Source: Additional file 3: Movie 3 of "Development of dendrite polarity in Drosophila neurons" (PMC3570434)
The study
The authors film microtubule growth in the dendrites of dendritic arborization neurons (peripheral sensory neurons just under the body surface) in living Drosophila embryos and larvae, and ask how microtubules are oriented at successive stages of dendrite development.

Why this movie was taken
It is the example for stage 3 of a series running from stage 1 embryos to larvae 2 days after hatching. Stage 3 is defined by longer branches and the start of secondary branches. EB1-GFP (single channel, shown in grey) is expressed in all neurons with elav-Gal4. It binds the plus ends of growing, not shrinking, microtubules; these can appear as moving bright spots (comets) whose direction reports microtubule polarity. Stars were added by the authors to mark example comets. Whole living embryo, confocal, one panel; the printed clock runs from 0 to 374 s, about 2 s per frame. No scale bar; orientation not stated. Whether this embryo carried the temperature-sensitive paralytic shi-ts1 background is not certain.

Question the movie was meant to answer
In which direction, relative to the cell body, do EB1-GFP comets move in dendrites at this stage?

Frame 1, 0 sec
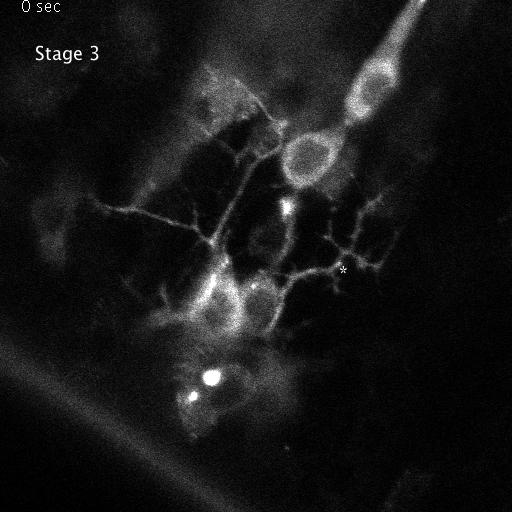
A cluster of peripheral sensory neurons in this living embryo is building its dendritic arbors, and the polarity of the microtubules inside them is under test. Each microtubule grows mainly at its plus end, where EB1 binds the newly added tubulin and falls off as that lattice matures. A moving EB1-GFP comet therefore shows which way a plus end points. Polarity matters because most kinesins walk toward plus ends and dynein toward minus ends, so it sets which motors carry cargo outward. In other work, mature Drosophila dendrites are mostly minus-end-out, with comets running toward the cell body, while axons are plus-end-out. The question is how far this pattern is established at stage 3.

The neurons fit that stage: long primary dendrites leave the cell bodies, fork, and carry short side twigs. EB1-GFP fills the cytoplasm around dimmer nuclei and continues into the branches, so much of it is probably unbound and comets must stand out above that pool. The star marks an example at a fork in one dendrite, but a single frame gives no direction. The brightest, blob-like signals near some cell bodies are too large for single comets and may be EB1-GFP accumulations.

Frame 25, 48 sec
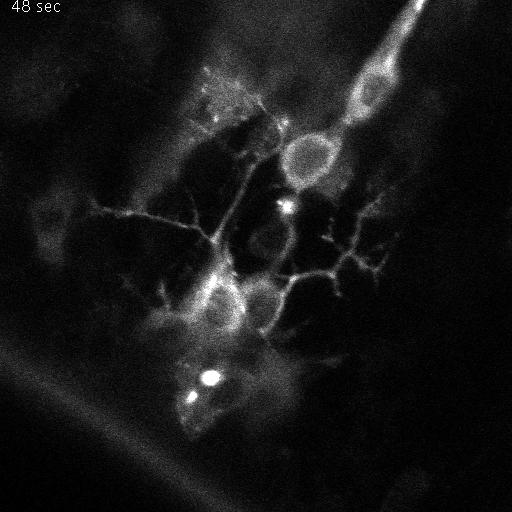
Microtubules are growing in both directions in these dendrites, so plus ends do not all point the same way at this stage. In the right-hand dendrite the starred EB1-GFP comet stands out clearly. It starts just beyond the first fork, passes the second after about 12–14 s, and climbs the upright twig until about 48 s, so this microtubule is plus-end-out; the authors' star follows it to 18 s. A second comet runs outward to the first fork by about 24 s, and a third leaves the dendrite's base and passes the neighbouring soma to reach the first bend by about 45 s. Another runs outward in the left neuron's long branch.

The left neuron's lateral branch shows the opposite: one EB1-GFP spot moves back toward the trunk between 0 and about 28 s, and another from about 40 s, as expected of minus-end-out microtubules.

The outward comets cover roughly one soma width per minute, plausible for microtubule growth. Beside the soma, where this dendrite joins its cell body is hidden, so direction there is given relative to the dendrite's base; beyond the bend it is clear. The main branches and large bright blobs stay put, so growth runs inside a largely stable arbor.

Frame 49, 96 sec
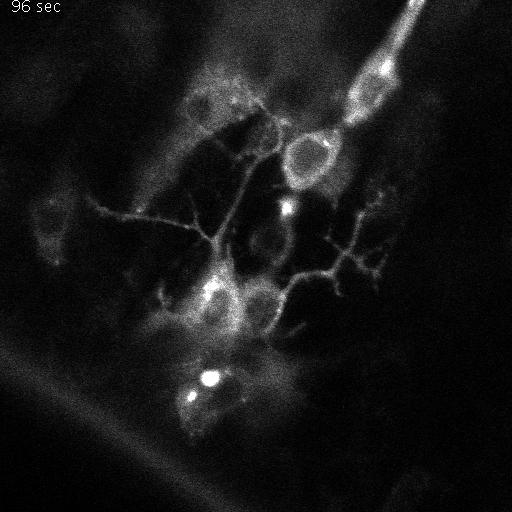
Microtubules keep growing both ways, now within the same branches. In the right-hand dendrite one EB1-GFP comet leaves the first bend and runs outward almost to the first fork by 96 s, and another climbs the upright twig from about 60 s. Against them, one spot moves from the bend toward the dendrite's base between about 60 and 95 s, and a second runs from the distal fork back toward the first fork from about 76 s. Plus-end-out and minus-end-out microtubules therefore lie side by side in one dendrite.

The left neuron's long branch behaves the same way. Its earlier outward comet reaches the branch's far end by about 68 s, while another moves toward the fork from about 50 to 84 s and a third starts inward from the far end at about 76 s. Because this branch is continuous with its own trunk, inward here means toward the cell body. The authors star none of these.

In the round soma, a compact EB1-GFP spot appears at the cytoplasmic rim by 72 s and stays nearly in place to 96 s. The moving comets nearby make a steadily growing end unlikely there; a small accumulation or successive plus ends at one site fit better. The primary branches keep their layout.

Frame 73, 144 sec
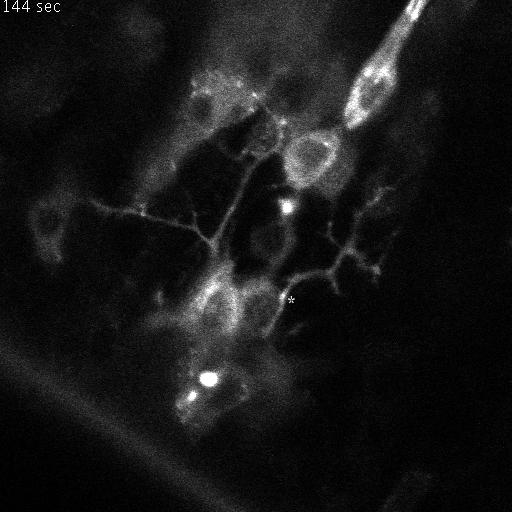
Growing plus ends now run strongly toward the cell bodies, while outward growth continues in the distal right-hand twigs. In the proximal right-hand dendrite the authors star a compact EB1-GFP spot from 134 to 146 s. It appears below the first bend and shifts steadily toward the dendrite's base beside the soma, inward if the dendrite joins its cell body there. Farther out, another comet moves back from near the first fork toward the bend at about 106–122 s. In the left neuron's long branch a bright comet starts from the far end at about 108 s and travels toward the fork, the minus-end-out orientation.

Outward comets persist too: the one in the upright twig reaches its upper part by about 106 s, and another runs out along the curved side twig from about 105 s. That twig looks longer as its comet advances, so filling by EB1-GFP, or focus, can explain the change without real extension.

In the hazy cell above the arbors, small EB1-GFP puncta rearrange every few seconds, which fits plus ends growing through the cytoplasm in several directions. The round soma's rim spot fades after about 104 s, so it was not a lasting accumulation; a transient plus end or loss of focus fits. The main dendrites persist.

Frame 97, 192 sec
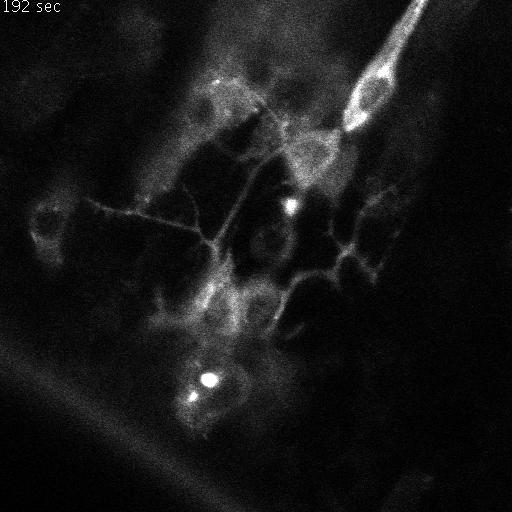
A microtubule in the long branch between the round soma and the left neuron's first fork grows all the way back to its cell body. Its EB1-GFP comet crosses most of the branch, reaches the fork at about 175–180 s and continues into the trunk by about 192 s, covering roughly one and a half soma widths per minute. The authors' star follows it from 148 to 166 s. This branch is continuous with the trunk of the neuron below, so the microtubule is minus-end-out, the mature orientation. A fainter comet trails it inward in the same branch from about 148 to 186 s.

In the right-hand dendrite the spot starred at 134–146 s moves inward to about 155 s, lingers, then a spot moves on toward the base from about 168 to 188 s. That could be one plus end that paused or two successive ones. Beyond the first fork, EB1-GFP moves the other way, outward toward and past the distal fork between about 152 and 194 s. Mixed polarity therefore holds, with inward growth in the left neuron and both directions in the right-hand dendrite.

The main branches persist. A twig on the left arbor appears longer, but the round soma's nucleus blurs too, so a focal shift could explain both.

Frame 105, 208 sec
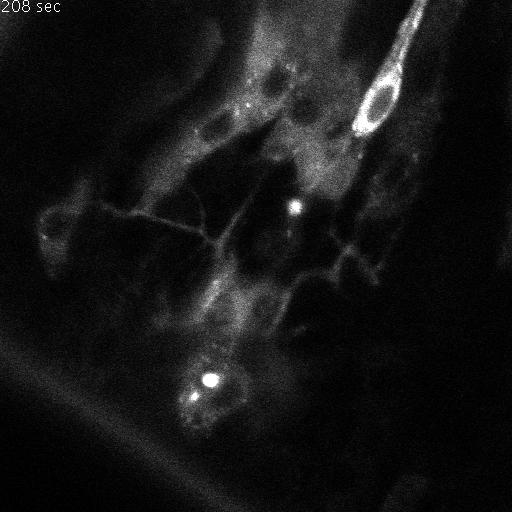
The neurons are displaced abruptly between 206 and 208 s, most likely because the living embryo twitched, although refocusing by the operator is possible. The upper cells and the spindle-shaped neuron shift most, the far-left neuron and round soma less, and the large EB1-GFP accumulations in the lower cell barely move. This unevenness could mean tissue deformation, but a brief twitch recorded line by line, or obliquely lying cells seen at a new depth, could look the same. Cells above the arbors now show sharp, dark nuclei, while the round soma and distal right-hand twigs fade. Such a sudden change is too fast for dendrite growth or retraction, and the primary forks persist.

Up to 206 s, microtubules keep growing. In the left neuron's long branch an EB1-GFP spot moves a short way toward the fork between about 200 and 206 s, adding another probable minus-end-out example. In the right-hand dendrite a faint spot probably moves back from near the distal fork over the same seconds. Puncta in the upper cells keep rearranging, and puncta also lie around the newly visible nuclei, so microtubules are probably growing throughout these cell bodies, though no path can be followed there.

A spot lost across this jump need not mean that its microtubule stopped growing.

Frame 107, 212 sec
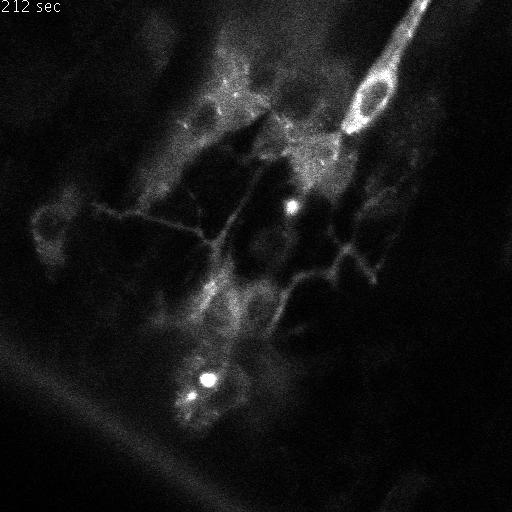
The embryo's tissue is still moving after the jump, and the neurons are being carried with it. The upper cells and the bright spindle-shaped neuron slide left and slightly up, mostly by 210 s, while the accumulations in the lower cell and the dendrite forks move much less. The sharp nuclei in the upper cells blur again, partly back toward their hazy look before 206 s. A muscle twitch followed by partial recoil would explain this uneven, several-second movement better than a single refocusing, although a drifting focal plane is not ruled out.

EB1-GFP puncta stand out more clearly in the upper cells' cytoplasm, and a few can be matched from 210 to 212 s. They shift largely with their cells, so this displacement cannot be read as microtubule growth.

Both arbors keep their primary forks. The curved twig on the left arbor fades, more likely through tilt or focus than retraction in 4 s. No dendrite gives a new comet direction.

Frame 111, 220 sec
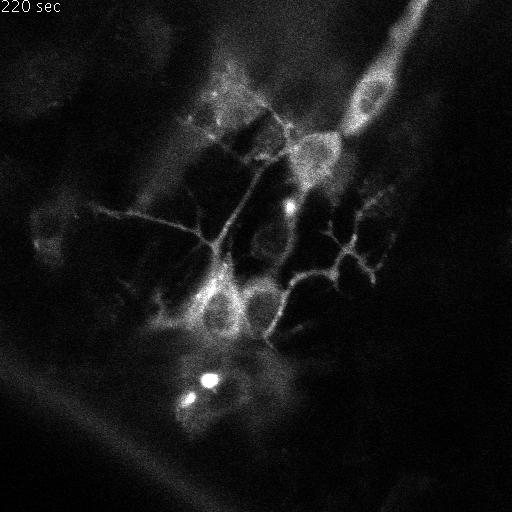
The neurons return almost to their view before the jump, showing that the arbors survived it intact. Their forks and nuclei are most blurred at 214–216 s, then sharpen at 218–220 s with little net sideways movement, while the upper cells' nuclei blur. The faint diagonal band at the embryo's edge shifts across itself over the same seconds although the neurons barely move, as expected if the focal depth is changing. Right-hand twigs and part of the left arbor's curved twig reappear within about 4 s, too fast for regrowth, so their earlier fading was largely focal. This mainly depth-wise recovery fits tissue relaxing or refocusing; I favoured a twitch too strongly at 212 s.

As the right-hand arbor sharpens, a bright EB1-GFP spot appears just beyond the distal fork at 218 s and lies slightly farther up the upright twig at 220 s. It is probably an outward-growing plus end, though two frames are few.

The round soma now tapers toward the bright EB1-GFP accumulation, and a thin process continues beyond it beside a dim cell. The accumulation may therefore lie within a neurite. Before that soma refocuses, a short EB1-GFP streak shifts slightly toward its tapered end between 212 and 218 s, possibly a growing plus end. It lies in or over the cell body, so it says nothing about dendrite polarity.

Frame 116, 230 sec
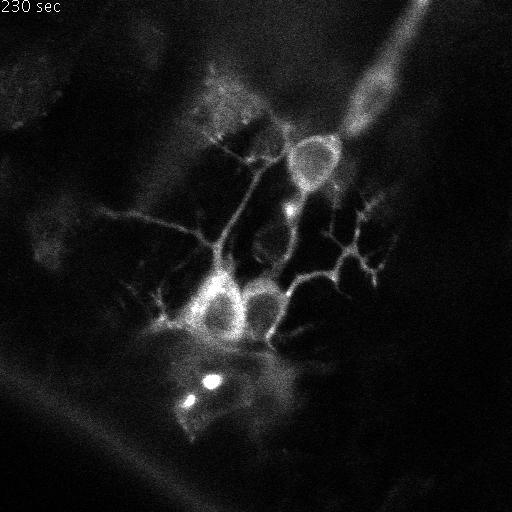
The tissue is still settling in depth, and the arbors are coming back into view rather than growing. Most of the change falls between 222 and 226 s: the round soma resolves into a cytoplasmic EB1-GFP rim around a dimmer nucleus, while the spindle-shaped neuron's nucleus blurs. The view then stays fairly steady to 230 s.

In the right-hand arbor, a microtubule grows outward in the upright twig: its EB1-GFP spot moves away from the distal fork between 220 and about 226 s, then slows. The plus end therefore points toward the twig tip, as with earlier comets in this twig. A compact spot at the first bend, clear from 226 s, hardly moves and gives no direction.

The twigs of the right-hand arbor again reach toward the round soma, and the fine basal twigs of the left neuron sharpen. Both reappear within seconds, too fast for growth.

A continuous process now runs from the round soma past the bright accumulation, along the dim cell to the lower somata. This supports the accumulation lying in or against a neurite, whose identity remains unclear.

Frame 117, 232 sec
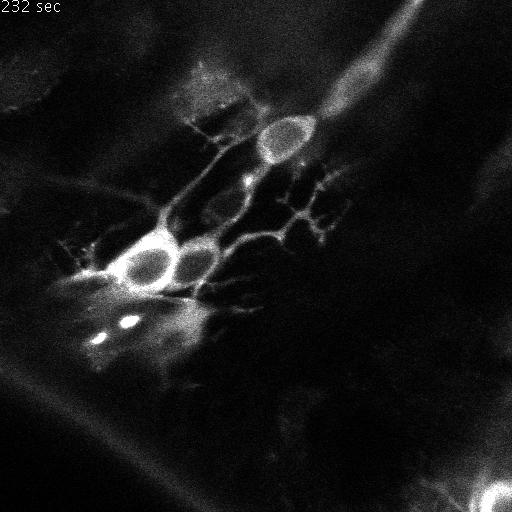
The embryo's body wall probably contracts here, dragging the whole sensory cluster sideways within one 2 s frame. The lower somata are displaced more than twice as far as the upper cells, and the EB1-GFP accumulations farthest of all, so the nuclei become slanted ovals. Displacement grows steadily in the order in which the image lines run, from the upper cells past the dendrite forks to the accumulations. A cluster moving as one piece while it is scanned would give this pattern, so the slant does not show that the tissue shears. The faint diagonal band below, perhaps the embryo's surface or its covering, stays put, and another bright cell enters at the lower right. This argues against a simple stage shift or refocusing and makes a twitch more likely for the earlier jump than I allowed at 220 s. If so, this embryo is not fully paralysed.

The arbors keep their main forks and connections. The EB1-GFP accumulations travel with the lower cell and the neurite, supporting their being part of the tissue. The left branch fades while basal twigs sharpen, too fast for growth. Comet motion cannot be separated from this displacement.

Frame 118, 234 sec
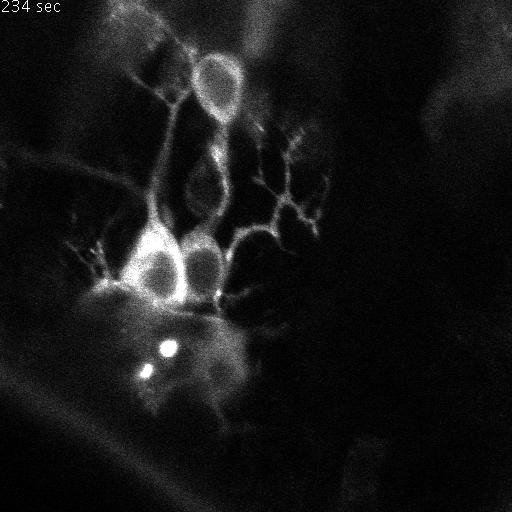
The sensory cluster is already swinging back toward its earlier place, probably as the body wall recoils. Compared with its position before the twitch, the displacement is now largest in the round soma and upper cells, smaller in the lower somata, and least in the EB1-GFP accumulations, which have moved back about halfway. This reversed order again follows the order of the image lines, as expected if the whole cluster passed its farthest point and was returning while it was scanned. The upper end therefore need not have been pulled separately. The slanted nuclei stand upright again and one stretched accumulation becomes round, so much of the slant at 232 s was distortion by movement. The faint diagonal band moves only slightly, still favouring tissue movement, and the bright cell that entered at 232 s is gone.

Both arbors keep their primary forks, so the dendrites ride with the tissue without tearing. The lower right twig fades and others sharpen, most likely through depth.

A compact EB1-GFP spot stands out near the base of the right-hand dendrite, beside a twig. It may be a plus end, but one frame during motion gives no direction.

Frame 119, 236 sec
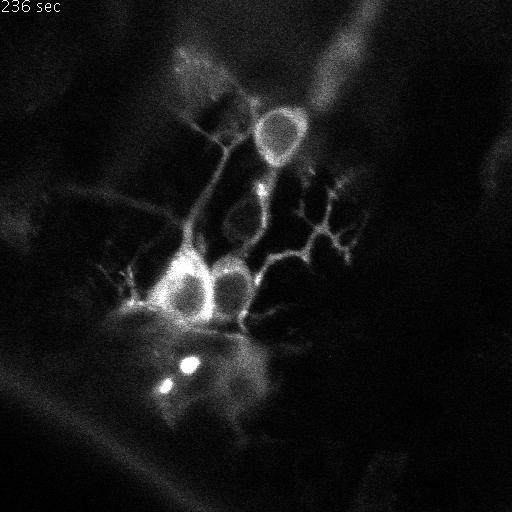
The sensory cluster has recoiled most of the way toward its place before the twitch. The round soma and upper cells travel farthest in this step, about three times as far as the EB1-GFP accumulations, but they were also caught farthest out at 234 s. What displacement remains is now much more even, so the different distances mainly reflect where each part was when the previous image line was recorded. The distance from the round soma to the accumulations is again what it was at 230 s, so the cluster shows no lasting stretch or shortening. Muscle contraction and recoil is still the likeliest cause, with the tissue moving largely as one piece. The diagonal band hardly moves.

The dendrites keep their main forks and most twigs. In the right-hand dendrite, the compact EB1-GFP spot dims but stays at the twig junction, and the spot beside the neighbouring soma keeps its place along the branch. Neither shows growth relative to its dendrite in this step.

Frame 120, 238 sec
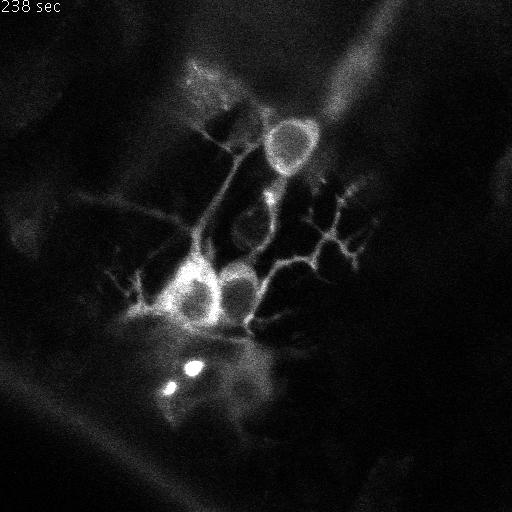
The recoil continues more slowly, and the sensory cluster keeps drifting back toward its place before the twitch. The round soma and upper cells move about twice as far as the EB1-GFP accumulations, with the lower somata between, but each step is now small. The distance from the round soma to the accumulations changes by only 2–3%, too little to tell real shortening from movement during scanning or a change of depth. The diagonal band again stays put.

The dendrites ride along with their main forks connected. In the right-hand dendrite, the compact EB1-GFP spot beside the neighbouring soma gives way to a weaker, more diffuse streak, and the one at the twig junction dims further. Plus ends may have stopped growing there, but a fine twig beyond the first bend and the upper cells' puncta sharpen together, so a depth change is at least as likely. No comet advances measurably along its branch in this 2 s step, so polarity is neither supported nor weakened here.

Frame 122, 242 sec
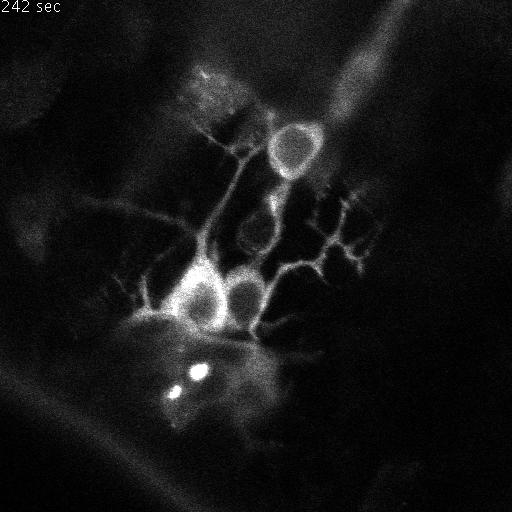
The tissue movement is running down, and the sensory cluster now shifts almost as one piece. Most of its displacement falls between 238 and 240 s. From 240 to 242 s the lower somata and their EB1-GFP accumulations nearly stop, while the round soma still settles slightly. Over the whole interval the two ends move by similar amounts, and the distance between them is the same as before the twitch, so the dendrites and neurite between them were not left stretched or shortened. The diagonal band may also shift slightly, so whole-embryo movement could now contribute.

Both arbors keep their main forks. The dim cell's outline and a lower right twig sharpen as the neurite's accumulation dims and looks elongated, which probably reflects depth rather than EB1 redistribution.

In the right-hand dendrite, EB1-GFP is smoother along the trunk beside the soma, with no spot advancing relative to its branch points in these 4 s. This gap is too short and too disturbed to bear on polarity.

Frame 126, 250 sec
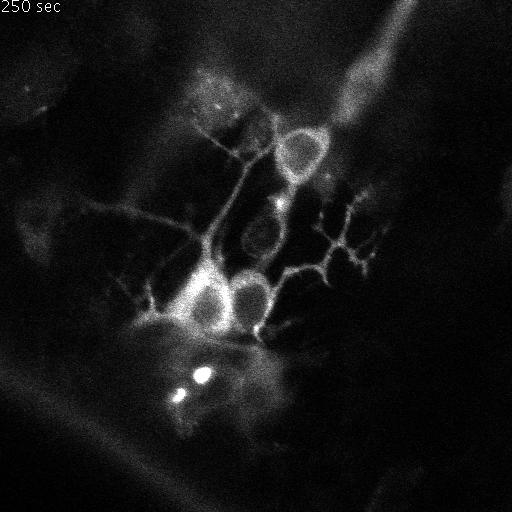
The tissue is settling more gently now, carrying the sensory cluster along while its depth swings and reverses. The lower cell and basal twigs sharpen by 246 s as the left branch and distal right-hand twigs blur, then most of this reverses by 250 s. These fine processes therefore drift through focus rather than retract and regrow. The round soma and lower somata shift about equally, the EB1-GFP accumulations somewhat less, and both arbors keep their forks.

At the base of the right-hand dendrite, a compact EB1-GFP spot appears by 246 s at the twig junction where one dimmed after 234 s. It outlasts the focal reversal, so depth alone explains it poorly. Successive plus ends passing or starting at this branch point, or a local accumulation, could explain its return. It stays at the junction, so it gives no direction.

Puncta sharpen in the upper cells, and in another at the far upper left, probably growing plus ends returning to focus. Spots also return to focus in the upright and curved right-hand twigs, but they shift too little to give a direction.

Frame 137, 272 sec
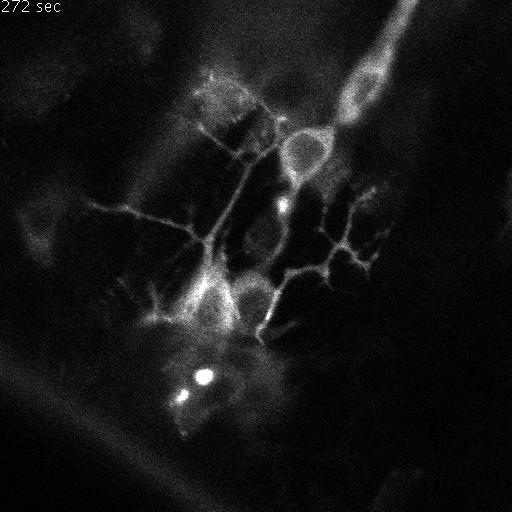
A microtubule in the right-hand dendrite probably grows toward the dendrite's base. The EB1-GFP spot at the basal twig junction fades by 258 s, as another appears farther along the branch, beside the neighbouring soma, from about 256 s. This jump is too long and quick for one comet, so separate plus ends are likelier. The new one lengthens into a bright streak whose leading end shifts steadily toward the base to 272 s, at close to one soma width per minute, similar to the comet starred in this stretch at 134–146 s. It is unstarred, but its steady course makes it a fair inward example, minus-end-out if the dendrite joins its cell body at the base.

The tissue has largely settled, with only a slight drift of the cluster. The spindle-shaped neuron's nucleus and the left branch sharpen while the lower somata become hazier and more streaky, so the focal plane is again crossing cells at different depths. The neurite's EB1-GFP accumulation brightens and rounds up, perhaps for the same reason. Main forks persist.

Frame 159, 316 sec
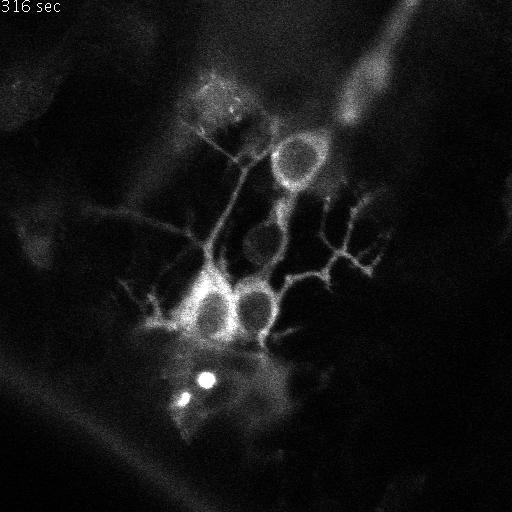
Microtubules again grow in opposite directions within the right-hand arbor. The EB1-GFP comet beside the neighbouring soma completes its run toward the base, reaching the basal twig junction at about 284 s. EB1-GFP then stays bright at that junction until about 300 s, so plus ends may pause or pass one another there, or EB1-GFP may accumulate.

At the distal fork a bright spot appears at about 286 s and moves outward up the upright twig until about 310 s, close to one soma width per minute. That microtubule is plus-end-out, like earlier ones in the same twig. The authors star neither comet, but both can be followed from frame to frame. Mixed polarity is therefore seen once more in one dendrite.

The lower neurons haze until 286 s, then sharpen while the spindle-shaped neuron and left branch blur, a depth shift. The neurite's accumulation fades into a diffuse streak over the same period, again probably by depth. Main forks persist.

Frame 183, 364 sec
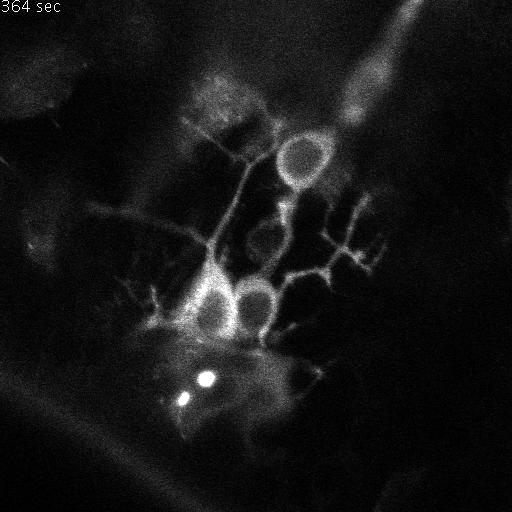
A microtubule grows outward in the long branch between the left-hand neuron's first fork and the round soma. Its faint EB1-GFP spot can be followed from about 325 s and moves away from the fork until about 362 s, at a little under one soma width per minute. The authors' star accompanies it from 352 to 358 s and shifts the same way. The plus end therefore points away from the cell body, in the same branch that held the starred inward comet at 148–166 s. Plus-end-out and minus-end-out microtubules thus share this branch.

In the right-hand arbor, EB1-GFP at the tip of the curved twig is sharp at 324 s, then fades. On the branch beyond the distal fork, a small bright projection stands out from about 338 s and persists to 364 s. It lies at the foot of a fine oblique twig already faintly visible at 318–324 s, so local EB1-GFP in an existing twig, or depth, explains it better than a new one.

The main forks persist.

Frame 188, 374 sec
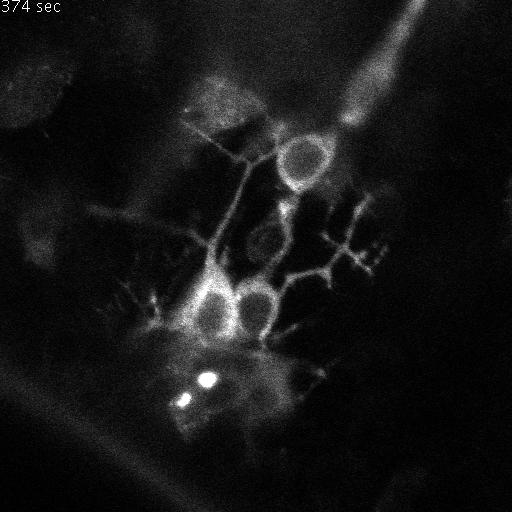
Microtubules probably keep turning over inside a stable arbor, but these last 10 s give no new direction. In the left neuron's long branch the comet starred at 352–358 s reaches its farthest point, lingers there to about 370 s and fades, as when a microtubule pauses or stops growing, or its end leaves focus. EB1-GFP becomes beaded in the left neuron's upright basal twig and in the fine distal twigs on the right. Plus ends could lie there, but the beads do not form a track, and dim, thin processes look uneven near the detection limit.

The small projection beyond the right-hand distal fork persists but dims, so it remains a local accumulation or part of a twig. The left neuron's lateral branch also fades slightly near its base, probably through depth, while all main forks persist.

The movie therefore ends with starred comets that ran outward in both arbors and starred comets that ran inward in both, along with many unstarred ones. Polarity is mixed at stage 3 within single branches. These few neurons cannot set the proportion for the stage.

